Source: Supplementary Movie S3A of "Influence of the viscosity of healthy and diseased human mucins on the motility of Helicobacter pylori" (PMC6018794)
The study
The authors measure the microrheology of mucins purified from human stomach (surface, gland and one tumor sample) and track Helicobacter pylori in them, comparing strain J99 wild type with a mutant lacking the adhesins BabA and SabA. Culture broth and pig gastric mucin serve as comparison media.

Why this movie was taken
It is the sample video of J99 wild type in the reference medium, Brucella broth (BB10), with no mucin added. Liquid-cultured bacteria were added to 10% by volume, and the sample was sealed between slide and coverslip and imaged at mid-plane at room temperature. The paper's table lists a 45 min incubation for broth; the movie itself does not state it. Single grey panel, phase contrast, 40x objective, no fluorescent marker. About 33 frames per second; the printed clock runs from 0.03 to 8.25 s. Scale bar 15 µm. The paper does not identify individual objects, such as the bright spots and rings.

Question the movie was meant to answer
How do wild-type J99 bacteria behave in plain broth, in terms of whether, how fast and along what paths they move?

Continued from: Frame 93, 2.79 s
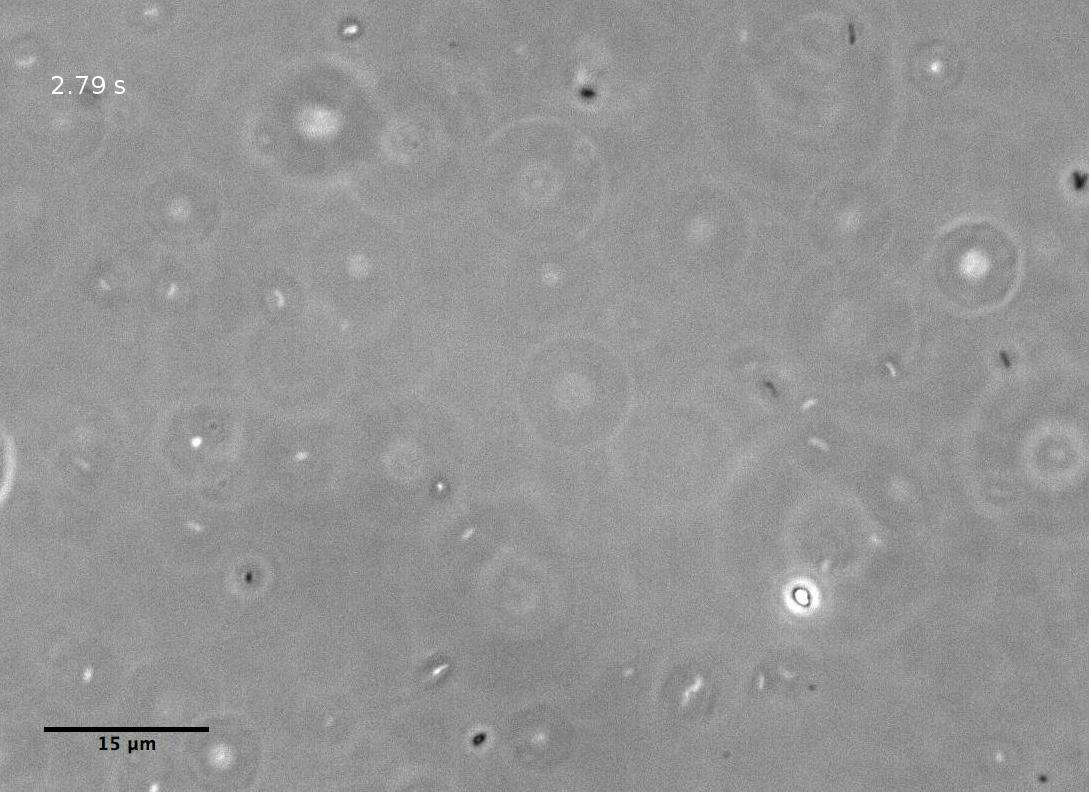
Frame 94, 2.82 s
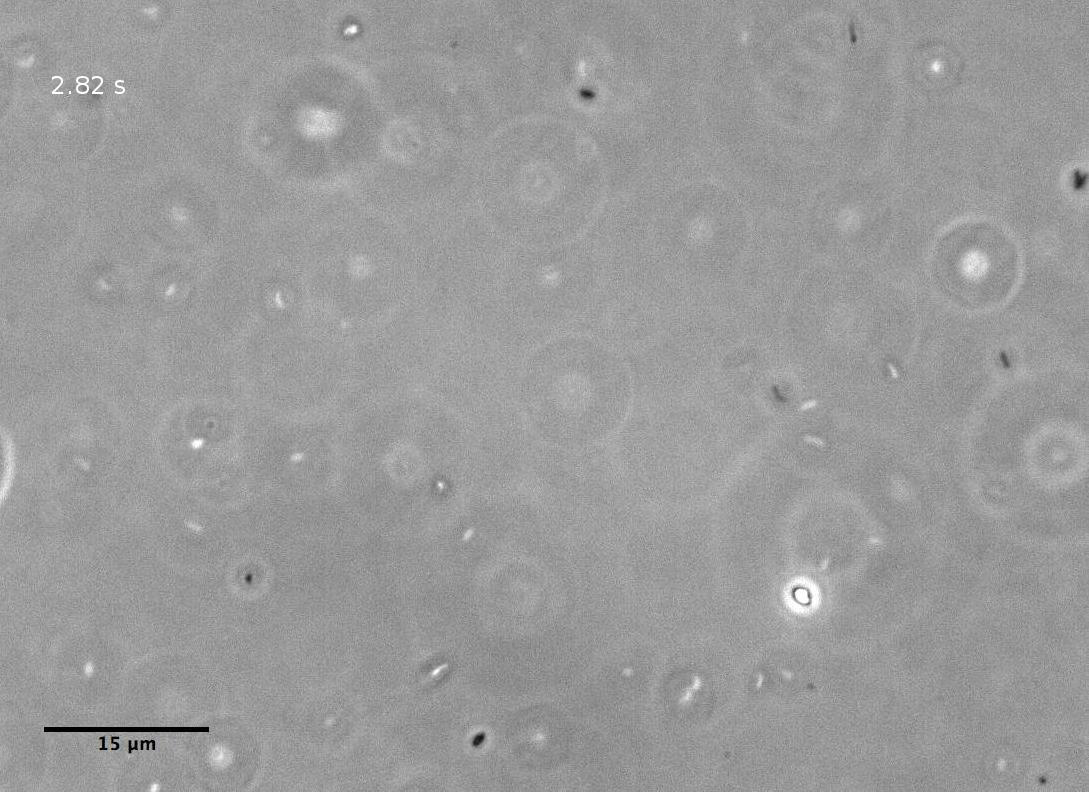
Flagellar thrust continues without any visible change of state over this 0.03 s step. The runner that passed through the mid-field meeting advances about 0.8–1 µm further down and right, keeping its heading. Its changing outline makes that distance too uncertain to call a speed-up from roughly 22 µm/s. A bright cell near the lower left edge moves about 0.7 µm upward, and one at mid-left about 0.5 µm to the left, while the refractile body hardly shifts, so these cells are propelling themselves.

The runner's body goes from a short slanted rod to a clearly bent shape. A curved bright cell at left straightens in projection with almost no travel, and a compact bright cell below it lengthens. Curved bodies rolling or tilting probably explain these changes, as before, without any turn in the path.

The bent swimmer and the drifting cell below the refractile body still share a joined image, and the halted runner beside them still makes no headway; one frame adds nothing about binding.

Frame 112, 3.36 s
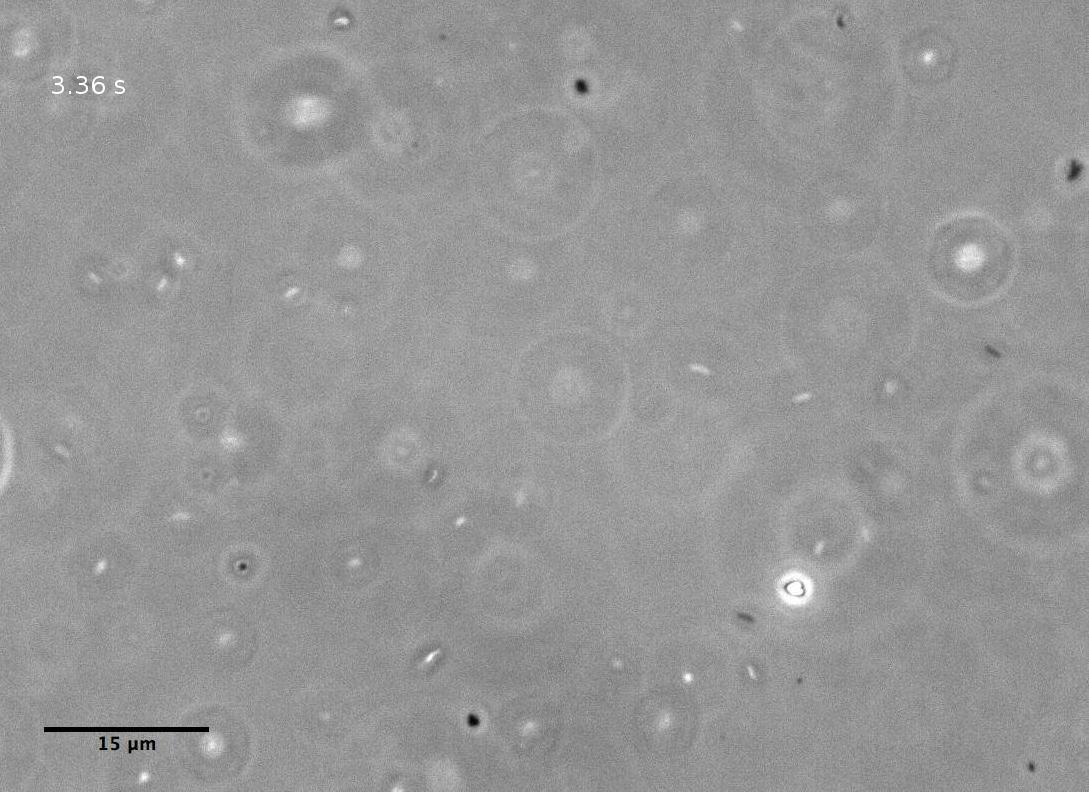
The halted runner below the refractile body restarts on a new heading. It barely moves until about 3.0 s, then swims up and left, fading through focus and turning dark; its last 4–5 µm before 3.36 s are covered at about 19 µm/s. The stop therefore lasted roughly half a second, and full thrust returned.

To its left, the bent slow swimmer leaves the overlapping drifting cell behind. By 3.36 s they lie about 4 µm apart, and the swimmer keeps its earlier line and about 5 µm/s, so the joined image was a passing contact or overlap in depth, not stable adhesion.

Elsewhere thrust holds steady. The bent runner slides past a bright drifting cell and covers about 10–11 µm (20 µm/s), fading. Another near it heads the opposite way, 12 µm at about 22 µm/s, and a third rises 9–10 µm at lower left at about 17 µm/s.

Near the large ringed body at right, a dark cell drifts with the refractile body but turns by roughly 40°. A non-propelled rod this size could turn that much by rotational Brownian motion, though tilt or weak motor activity could contribute.

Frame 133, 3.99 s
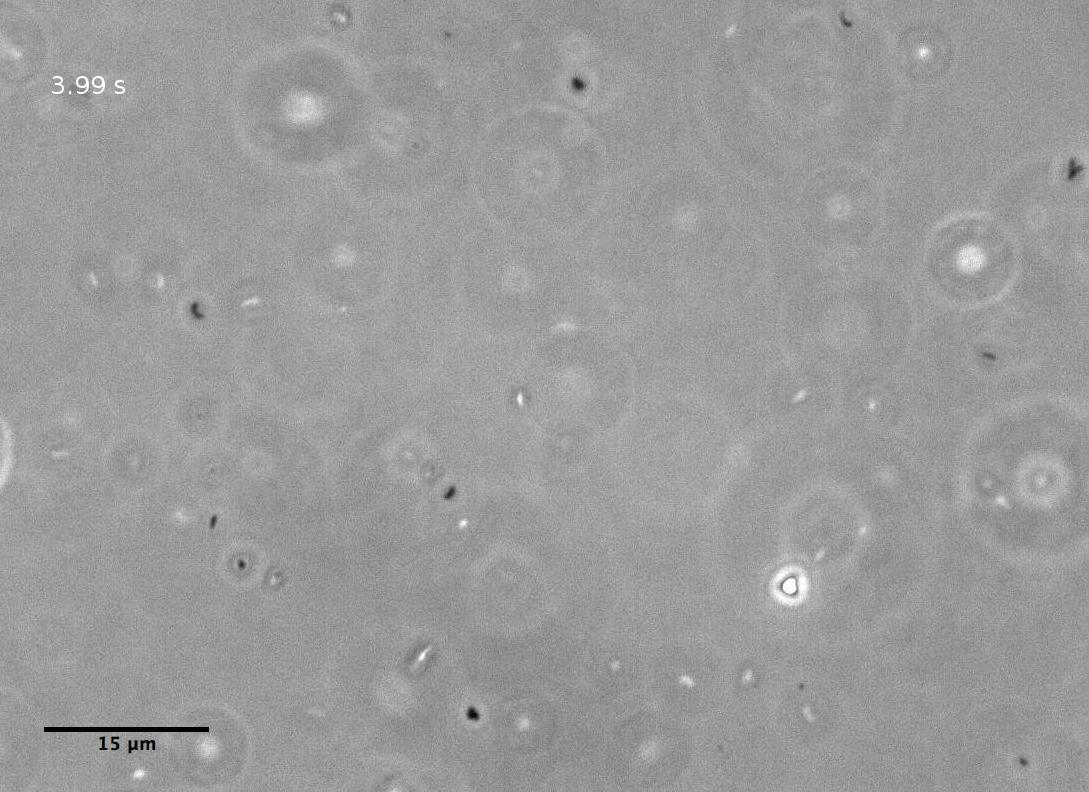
The runner below the refractile body reverses at full speed. At about 3.36 s it stops its up-left run and within a frame or two heads back down and right, nearly opposite, with the same contrast sequence in reverse: dark, faint, bright. It thus retraces its path in depth as well as in the plane, then passes two cells and swims on, about 10 µm in all at an average 16 µm/s. A switch in flagellar rotation explains this best.

Elsewhere thrust looks graded across the population. The runner crossing mid-field covers about 13 µm almost straight (20–21 µm/s). Others swim at about 17 and 14 µm/s, one left of the scale bar's end rises at about 11 µm/s, and a curved cell at upper left swims past a near-stationary neighbour at about 8 µm/s, turning from bright to dark. Motor torque, flagellar number or body shape could differ, although swimming out of plane also lowers apparent speed. This weakens my separate 'slower class' at 1.86 s.

At right, a runner passes within 1–2 µm of the nearly stationary cell beside a second, lower ringed body and continues at 16–19 µm/s, without sticking.

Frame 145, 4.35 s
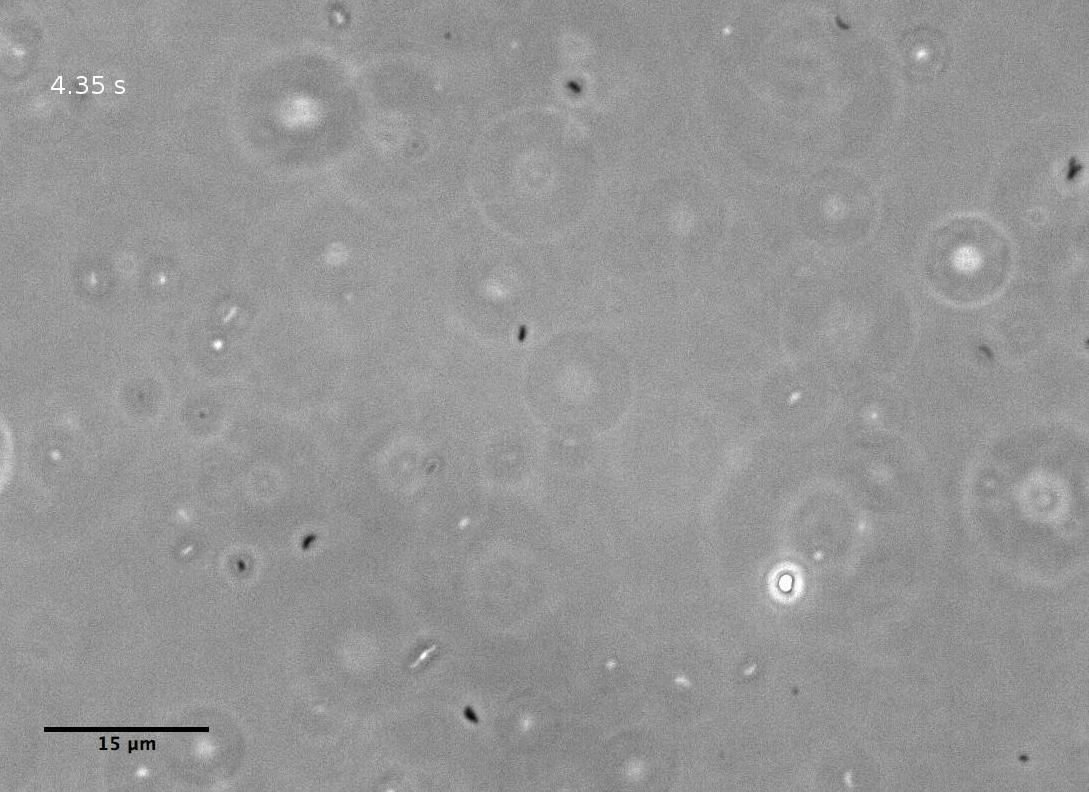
Flagellar thrust continues in many cells at once, again graded: apparent speeds run from about 6 to 19 µm/s, supporting a continuum. Below the refractile body, the cell that reversed swims another 7 µm down and right (19–20 µm/s), so thrust after the switch is sustained, while near mid-field two cells cover about 6 µm on different headings (16–18 µm/s). The cell beside the nearly stationary dark-centred one at lower left swims away at about 13 µm/s, gaining contrast, while the dark cell just above heads nearly the opposite way at about 10 µm/s and turns bright.

The curved cell at upper left goes from dark through faint back to bright over 3.6 µm (10 µm/s), with no reversal in projection. It probably recrosses the focal plane on an undulating path, so part of its speed is hidden. It passes a slower cell about 2.5 µm away without being held.

The lower ringed body at right moves about 1.6 µm across the slight background drift. It may be a weak swimmer far from focus, but a round particle carried by flow at another depth is also possible.

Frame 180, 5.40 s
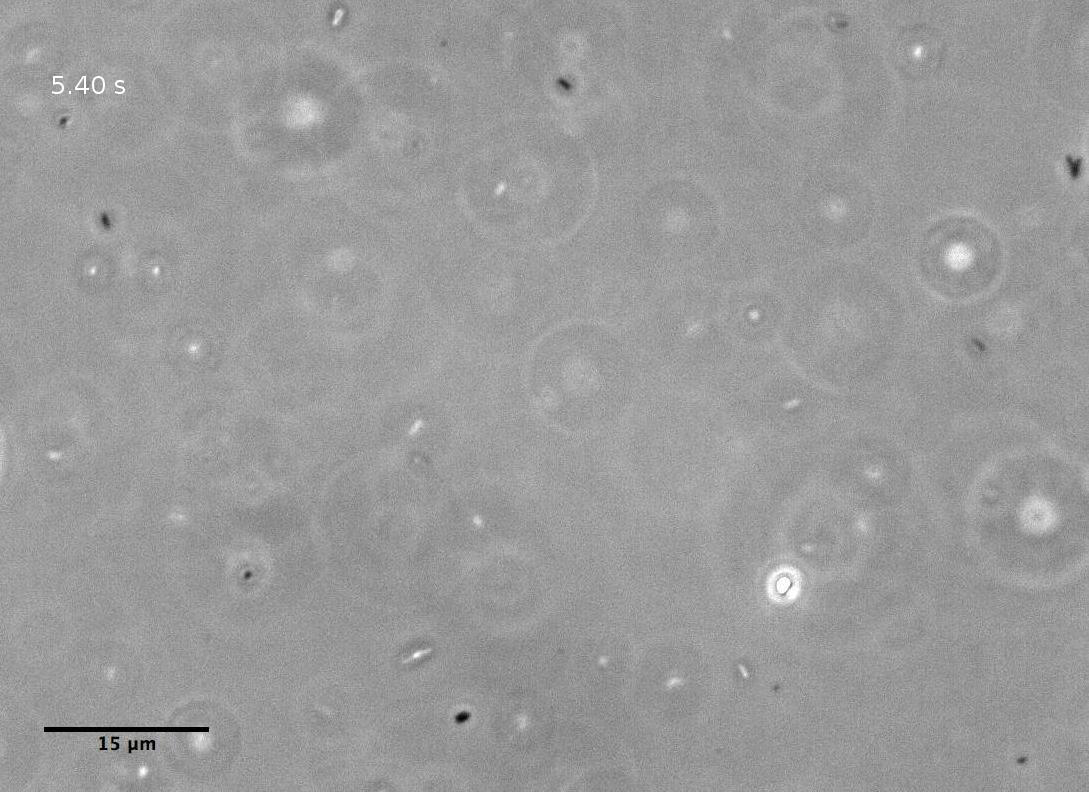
Flagellar thrust carries most swimmers along long, smooth paths, but one more run is interrupted. The dark cell near mid-field swims upward about 13–14 µm at roughly 16 µm/s, turning bright as it probably changes depth. It then stops at about 5.2 s, and over the last 0.18 s it even slips back by about 0.7 µm when 3 µm of advance was expected, while its body tilts from upright to slanted. It stays bright and sharp, so a dive along the optical axis fits poorly; its motors may have stalled or switched direction, but a reversal is not yet resolved.

Elsewhere, one runner covers about 20 µm almost straight at 19–20 µm/s, and the lower-left runner keeps to about 13–14 µm/s, supporting stable differences in thrust between cells. At left, a dark cell swims 16–17 µm at about 16 µm/s, threading between two nearly stationary cells roughly 6 µm apart without visibly slowing.

The lower ringed body averages only about 1.5 µm/s, which either weak swimming or local flow could explain.

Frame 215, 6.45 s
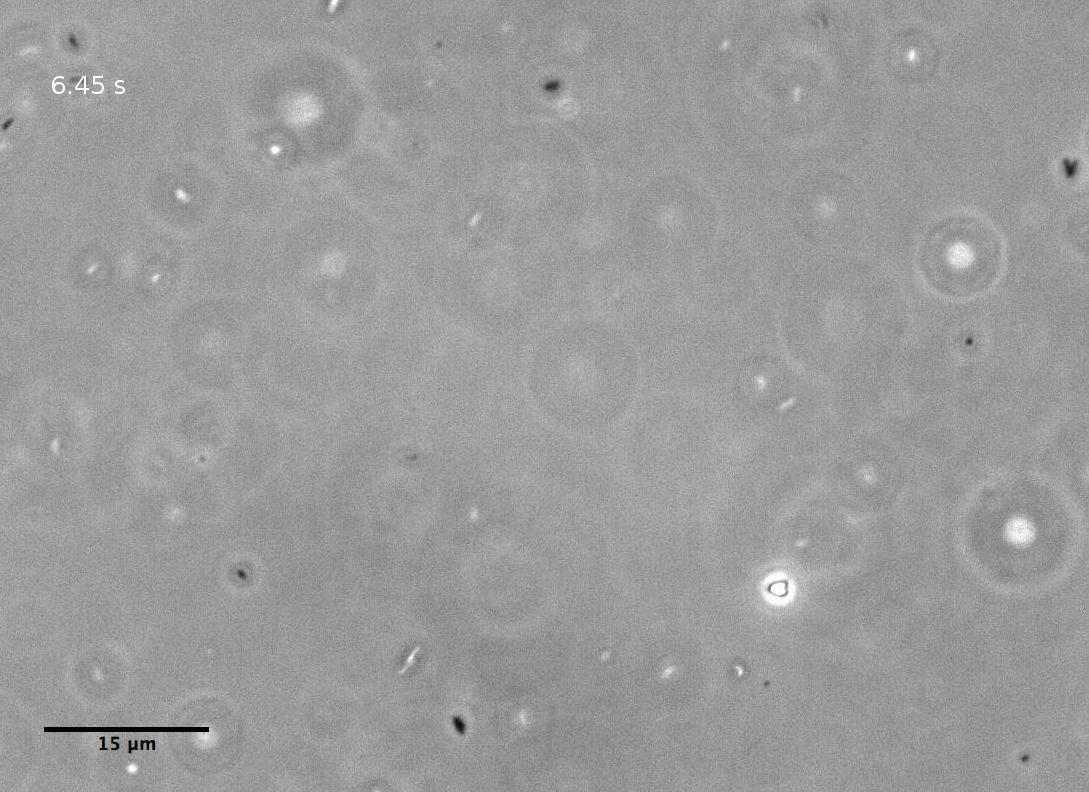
The runner that stalled near mid-field at 5.40 s now backs away slowly. It stays in view throughout as a bright rod and creeps down and left, roughly along its own long axis and about 140–145° from its former heading, covering nearly 4 µm at about 3.6 µm/s. Its earlier run was 16 µm/s. A motor switch with weak reverse thrust fits, but a slow turn after a stall is also possible.

At upper left, two oppositely heading runners come through a close meeting. The dark cell that threaded the near-stationary pair continues upward, covering about 16 µm (16 µm/s). The other swims down and right for about 13 µm (12 µm/s) on a gently bending path, turning bright as it probably changes depth. Their images merge near 5.76 s and are apart again by 5.91 s, so there is no lasting adhesion, though contact and overlap in depth remain indistinguishable.

The lower-left runner holds about 14 µm/s until it fades, again supporting stable thrust. Right of mid-field, a cell goes from bright to dark and back to bright while moving down about 6 µm, probably crossing the focal plane.

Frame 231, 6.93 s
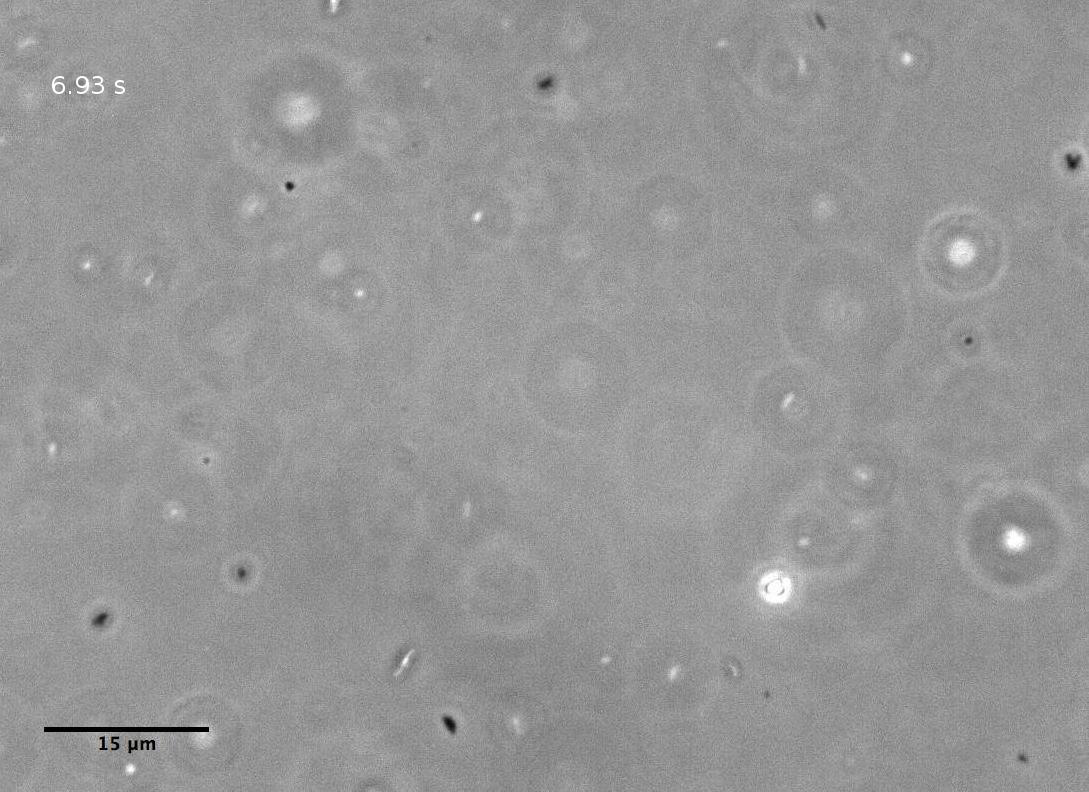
A runner near the top reverses in about one frame. It swims upward almost 6 µm at 19–20 µm/s until about 6.78 s, comes within about 1–1.5 µm of a near-stationary dark cell at the top edge, then heads straight back down at about 18–19 µm/s, covering 3.3 µm by 6.93 s. Its body stays upright throughout, so it backs up rather than flipping, which points to a switch in flagellar rotation. The encounter might have triggered it, or the timing may be chance.

Moderate swimmers also move through the depth of the broth. At lower left, a pale ring becomes a sharp dark cell while travelling 5 µm upward (10–11 µm/s), direct support that some rings are bacteria out of focus. The cell below the haloed object at upper left goes from bright through faint to dark, at a steady 7 µm/s, and to its left another swims 6–7 µm rightward (13–14 µm/s) and blurs.

Right of mid-field, a bright cell advances about 4 µm onto a neighbour that barely translates. It then spreads into a faint ring while its neighbour stays sharp, so they probably differ in depth and the overlap is not evidence of binding.

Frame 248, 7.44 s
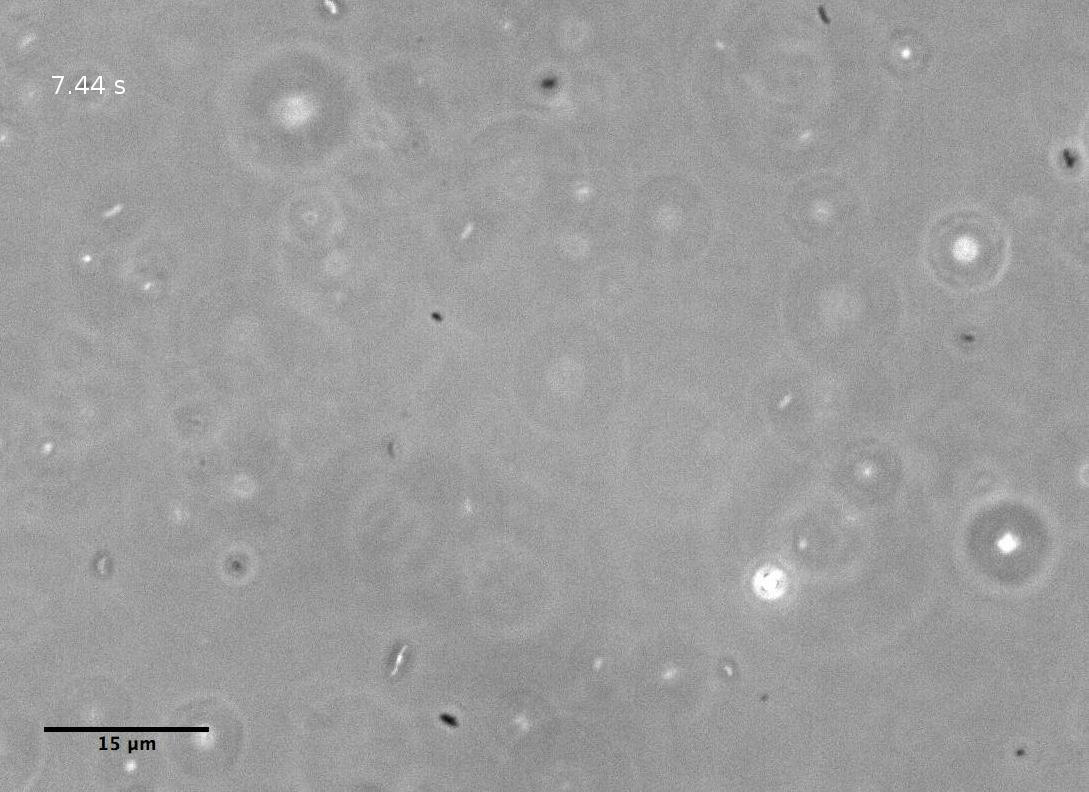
The runner that reversed near the top now has this second leg interrupted. It swims downward about 6 µm in 0.33 s (roughly 18 µm/s), then gains only about half a micron or less in the last 0.18 s, while its body swings from upright to strongly slanted. It stays bright, so a dive along the optical axis fits less well than a motor pause, switch or reorientation. No backward travel is seen yet, so this stop is not by itself a second reversal.

Thrust elsewhere is steady and graded. A runner entering at far left averages about 23 µm/s, another at left of mid-field swims 14 µm/s and turns dark, and the cell below the haloed object holds 7 µm/s while becoming a ring. The lower-left swimmer, sharp and dark at 6.93 s, rises 5 µm (10 µm/s) and blurs, so it has probably crossed the focal plane.

Right of mid-field, the faint overlapping image moves about 3–4 µm off its neighbour, which supports a difference in depth rather than binding.

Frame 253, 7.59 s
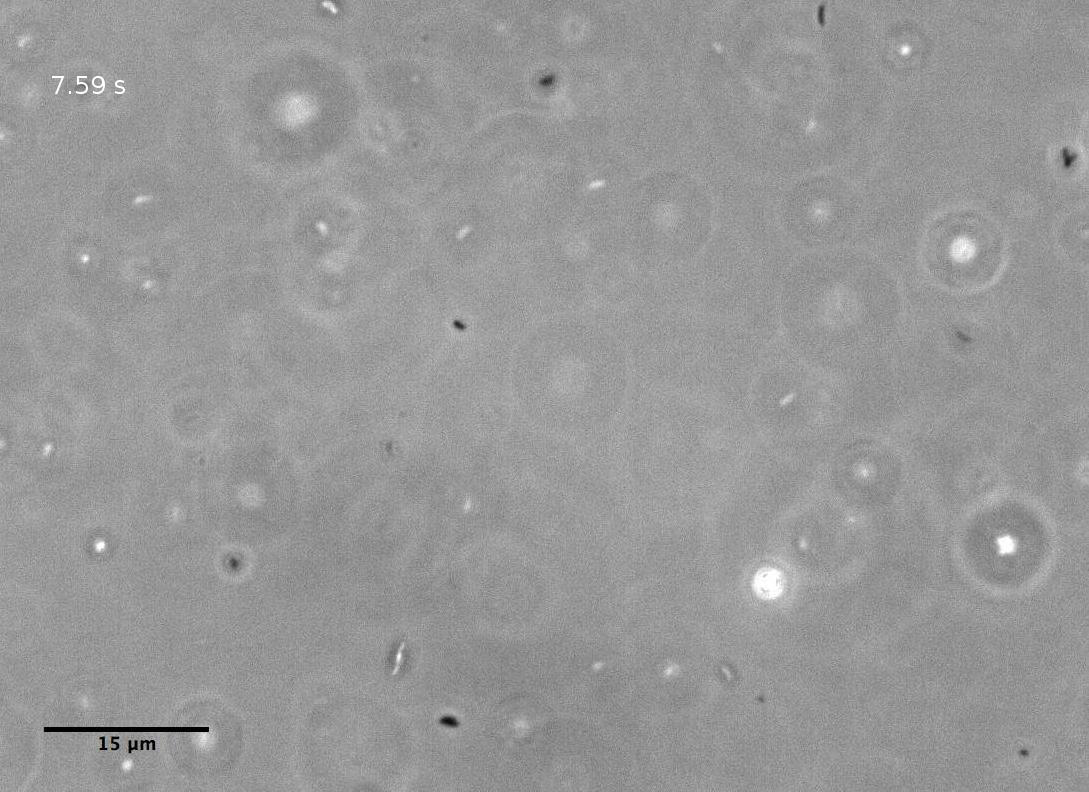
The runner near the top begins to back up again after its stall. The bright, slanted cell moves about 1 µm back upward, mostly in the last few hundredths of a second, and its body swings upright, while the refractile body shifts only about 0.1 µm. A second motor switch in under a second fits, but a turn or pitching could mimic so short a retreat.

Thrust is otherwise steady: the far-left runner covers 2.9 µm (19 µm/s) and the dark cell left of mid-field 2.1 µm (14 µm/s).

The lower-left riser, now bright, continues at about 11 µm/s while alternating between a compact dot and a longer shape. This repeated change favours body rolling, though near-frame-rate sampling prevents a reliable rotation rate.

Below the haloed object, a pale ring sharpens into a bright rod over 1.3–1.5 µm, again showing a bacterium changing depth.

